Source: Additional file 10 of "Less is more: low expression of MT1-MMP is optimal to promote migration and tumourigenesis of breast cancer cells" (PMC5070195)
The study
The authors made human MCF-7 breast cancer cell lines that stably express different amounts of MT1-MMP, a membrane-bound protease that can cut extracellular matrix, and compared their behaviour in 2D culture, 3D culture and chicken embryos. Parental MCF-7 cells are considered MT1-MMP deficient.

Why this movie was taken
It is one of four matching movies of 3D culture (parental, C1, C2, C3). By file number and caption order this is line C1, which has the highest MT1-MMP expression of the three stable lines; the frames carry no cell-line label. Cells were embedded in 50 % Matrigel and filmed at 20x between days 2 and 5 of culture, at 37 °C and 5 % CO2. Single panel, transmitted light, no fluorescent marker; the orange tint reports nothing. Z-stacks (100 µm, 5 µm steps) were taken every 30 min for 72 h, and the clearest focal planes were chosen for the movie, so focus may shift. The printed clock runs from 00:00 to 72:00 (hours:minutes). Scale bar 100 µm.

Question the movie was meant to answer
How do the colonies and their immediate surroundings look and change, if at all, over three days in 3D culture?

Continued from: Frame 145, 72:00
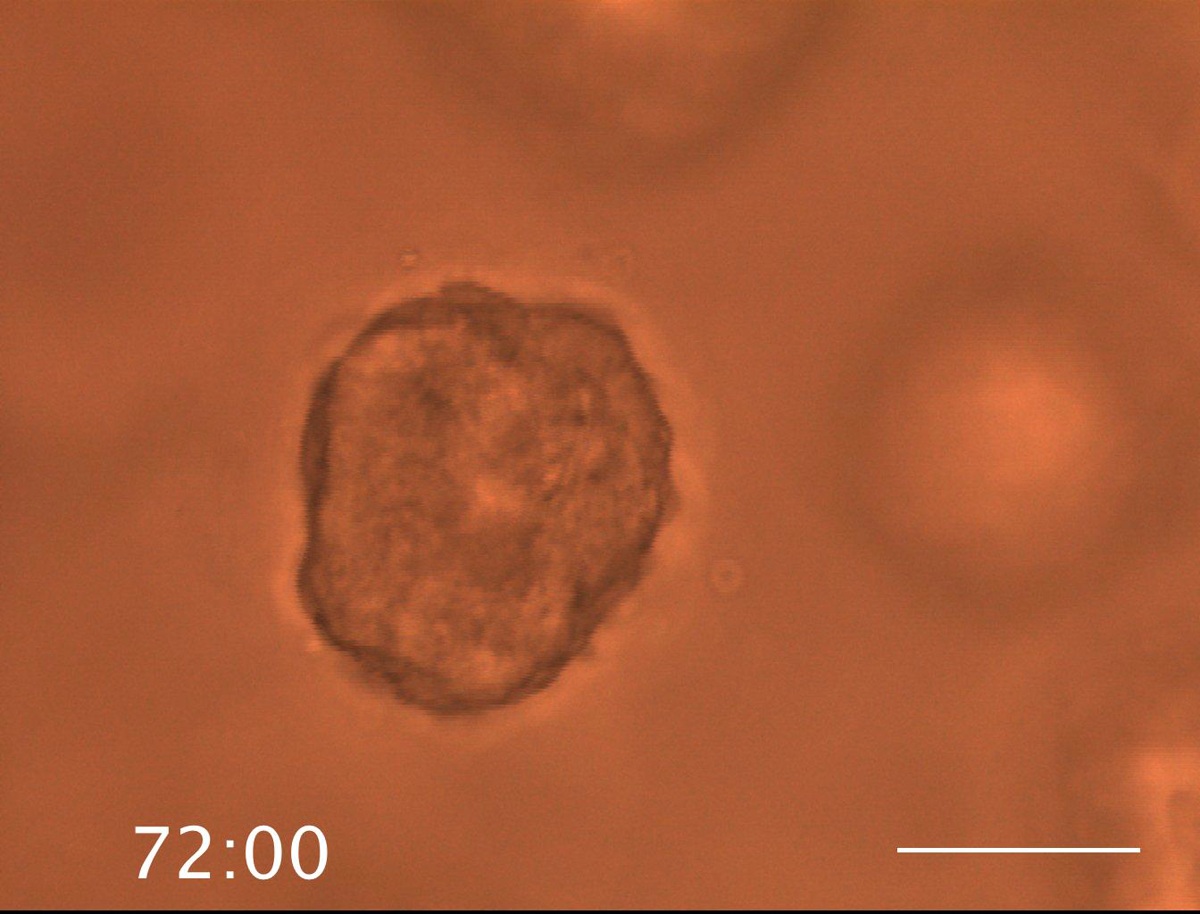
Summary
MCF-7 cells in soft basement-membrane gel grow as cohesive colonies. E-cadherin adhesion and cortical tension, known from other work, probably smooth the surface while local contractility or weaker adhesion lets cells or blebs bulge out. The large colony starts about 90 µm across with a smooth edge. It moves 25–30 µm by 09:00, then reverses and comes about 30 µm back by 18:00, ending near its starting place. Two colonies at the field edge merge at 20:30–21:30, and a cluster about 40 µm wide joins the large colony at 26:00–28:00, probably by fusion. A smaller colony travels about 50 µm from 24:30 to 30:00, leaving small bodies behind. The large colony is nearly circular at 32:30, shouldered and larger by 35:00, notched by 38:00, then widens from about 140 to 165 µm between 39:30 and 44:00. Afterwards its size is nearly steady. Bulges are repeatedly absorbed (38:30–54:30), although a multicellular cap persists at 57:00–67:30. At 72:00 it is about 155 by 175 µm, with an uneven outline. Rotation and focus changes could mimic some of this remodelling.

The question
Partly answered. The colonies stay compact and cohesive, enlarge, change outline, merge and sometimes move as groups, and no cell clearly escapes. The large colony's growth and changing shape show at 00:00, 35:00, 54:30 and 72:00. Small bodies, probably blebs, shed membrane or dying-cell debris, lie around it at 24:30 and 35:00 and are sparse by 54:30. As it enlarges they move apart (31:30–35:00 by about 17 µm), so the gel is pushed aside, but it shows no visible track, cavity or cleared zone; pale halos are mostly optical. The matching parental movie also shows cohesive colonies that enlarge, become bumpy after about 36:00 and release no obvious cells, so rough edges and bulging are not peculiar to this line. The debris is less evident there, and colonies merge in the C3 movie too. With one field per line and no cell-line label in the frames, these comparisons cannot show an MT1-MMP effect, and unlabelled transmitted light cannot exclude fine matrix cleavage.

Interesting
Whole colonies appear to move through the gel without an obvious path, back and forth in one case (00:00–18:00) and steadily in another (24:30–31:30, at about 9–13 µm/h). Cells may pull on matrix or loosen it locally. I am moderately confident, because small bodies stayed behind. Embedded beads and DQ-collagen, with an MT1-MMP inhibitor or catalytically dead mutant, would separate traction, gel flow and proteolysis.

Enlargement is uneven. If the colony is roughly spherical, its volume rises about fivefold overall, which division could supply, but the 39:30–44:00 burst, about half the volume again, is too fast for division. Swelling, flattening or hidden fusion could contribute; the cluster taken in at 28:00 is far too small. The widening is fairly certain, its cause is not. Differently labelled colonies, a nuclear marker and full 3D volumes would test this.

Bulges form and disappear within about an hour, without clear escape. Adhesion may restrain contractile cells; confidence is moderate, since rotation could hide bulges, although a dark mark that kept its place at 48:30–50:00 argues against much turning then. Membrane and myosin reporters, ROCK inhibition and E-cadherin blockade would distinguish blebs, cells and turning.

